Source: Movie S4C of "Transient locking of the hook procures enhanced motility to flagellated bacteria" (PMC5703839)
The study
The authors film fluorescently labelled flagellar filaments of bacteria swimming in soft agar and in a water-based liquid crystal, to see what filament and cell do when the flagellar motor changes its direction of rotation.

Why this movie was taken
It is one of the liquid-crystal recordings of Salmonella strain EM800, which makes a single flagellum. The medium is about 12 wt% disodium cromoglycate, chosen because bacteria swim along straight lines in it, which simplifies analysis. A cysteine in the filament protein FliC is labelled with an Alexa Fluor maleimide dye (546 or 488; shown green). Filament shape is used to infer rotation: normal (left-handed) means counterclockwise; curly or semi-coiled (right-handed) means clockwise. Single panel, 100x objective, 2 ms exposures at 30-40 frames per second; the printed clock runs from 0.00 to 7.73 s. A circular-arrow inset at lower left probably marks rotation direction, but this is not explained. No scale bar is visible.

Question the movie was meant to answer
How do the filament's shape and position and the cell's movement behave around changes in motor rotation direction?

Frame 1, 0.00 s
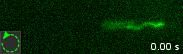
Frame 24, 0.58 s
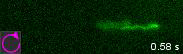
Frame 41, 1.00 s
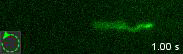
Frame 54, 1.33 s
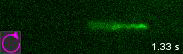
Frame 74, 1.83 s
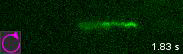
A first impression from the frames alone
Presumed clockwise runs are about twice as fast as presumed counterclockwise runs in the same cell. Seen: in the long clockwise episodes (about 1.15-2.50 s and 3.75-4.62 s) body and tip advance together at roughly 0.4-0.5 body lengths per second. The opening counterclockwise run manages about half of that. The later counterclockwise episodes are mostly spent lengthening, with only short joint advances. Known: a right-handed helix turning clockwise and a left-handed one turning counterclockwise push the same way, but the normal form is usually regarded as the propulsive one. Inference: in an anisotropic liquid crystal the narrow, curly-like filament may propel better than the wide normal helix, perhaps because it disturbs the director less or turns faster under load. If general, the best helix would depend on the medium, and clockwise rotation would be a true run mode there. Incomplete return to the normal form during short counterclockwise episodes is the main alternative.

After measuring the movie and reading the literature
Clockwise swimming can be faster in liquid crystal
In four filmed Salmonella cells in a thick liquid crystal, the single tail filament trailing behind the cell drove it about 1.2 to 2 times faster in sustained clockwise runs, when the filament was in its tight "curly" form, than in counterclockwise swimming with the usual wide form.

The decisive test, the same cells in an isotropic fluid of equal viscosity, is not in this data set, and motor torque was not measured. What follows is therefore a measured difference with an inferred cause.

The first reader saw one Salmonella cell advance faster when its motor was labelled clockwise (CW) than counterclockwise (CCW). For the long CW runs this is real: 17.5 and 14.5 px/s at the leading pole, against 9.2, 7.5 and 9.4 in three CCW episodes. It is not true of every episode. Only 5 of 8 neighbouring pairs agree by pole speed, 7 of 8 by cell midpoint, and the time-weighted ratio is 1.4. One brief CCW episode reached 14.9 and the last rose to 12.7. Once the filament had flipped around the body, CW was the slower state, 2.8 against 5.7 px/s. The claim is thus limited to sustained CW swimming with a trailing filament.

Within that limit the sign repeats in all three other movies that can test it: S4A 22.3 against 9.5 and 13.4, S4B 14.5 against 10.3, S2B 15-16 against 12.0. That is four of four cells, chosen by the authors as examples; two more opened movies could not test it fairly.

The filament wave has two states. CCW pitch is 16-18 px and CW 8.5 px, matching the normal and curly forms in Fig. S4. The wave peaks beat a phase-randomised null in 12 of 12 windows. Curly spins faster in S4B (10-11 against about 6 Hz) and S4C (14-16 against 5.5-11 Hz); S4A's CW rate lies at the sampling limit. Distance per turn is not consistently higher for curly, so the gain comes mainly from spin.

Simple isotropic drag theory at equal torque predicts that curly 1 swims 1.42 times and curly 2 about twice as fast as normal. A special effect of the liquid crystal is therefore unnecessary, though untested. Two results sit badly with equal torque: S4B's spin ratio is above the curly-1 prediction, and bodies wobble more slowly in CW.

The source paper says both forms push the same way and shows continuous runs, but no text or figure I opened compares speed or spin by direction. The nearest study opened found permanently curly E. coli slower than normal ones at similar spin near 100 Hz. What is left as new is the opposite order within single cells in this medium. That load reverses the order is inference.

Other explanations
1. Liquid-crystal-specific advantage of the narrow helix as main cause (about 15%). For: anisotropic medium. Against: no consistent gain per turn; isotropic theory gives the right size. Cannot be excluded without an isotropic control.
2. Transition time or partial return to the normal form in short CCW episodes as whole cause (about 12%; contributes in S4C). For: late CCW 12.7 and CCW 127-140 at 14.9. Against: S4B's 132-frame CCW run is steady at 10-12 px/s, then about 16 after the switch; the normal pitch is present in CCW.
3. Motor asymmetry, more CW torque (about 8%). Against: slower CW wobble; torque unmeasured.
4. Drift, position or focus (about 5%). For: CW signal is dimmer, 72 against 95-109, and S4B's CW speed declines during the run, 16 to 10.6. Against: CW is bracketed by slower CCW in S4A and S4B.

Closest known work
PMC7522084 (opened at passages) is nearest: permanently curly E. coli swam slower than normal cells (8.7-9.1 against 17.9 um/s) at similar spin (98-107 against 115 Hz), with less distance per turn. Same: two helix forms compared for speed and spin. Different: separate strains, more than one filament, much higher spin rates, opposite speed order.
PMC5703839 (source, opened): same cells, same direction of push, no speed by form.
PMC11853445 (review, opened at passages): no faster CW curly run in the passages seen.
PMC7834020 (abstract only): H. pylori faster CCW. PMC11539103 (abstract only): motor load regime sets speed.
Left as new: within-cell speed and spin of trailing curly against normal in a viscous liquid crystal, in four cells. The E. coli nematic study cited by the review was not found and is unread.

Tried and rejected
- Frame-shuffle null for the f-k peaks was unsuitable: it spreads slow wobble into the high band, giving ratios mostly below 1. Replaced by phase randomisation per column, which keeps each column's spectrum; it tests coherence along the filament, so it does not remove aliasing in S4A.
- S4A CCW block statistics have outliers (-46 px/s) where the cell overlaps clock text; Theil-Sen slopes and net displacement (9.8 against 21.8) used.
- First S2B tracking locked onto the inset; repeated with masks.
- S2A's short CW stretch not counted: the filament is still winding or has just finished.

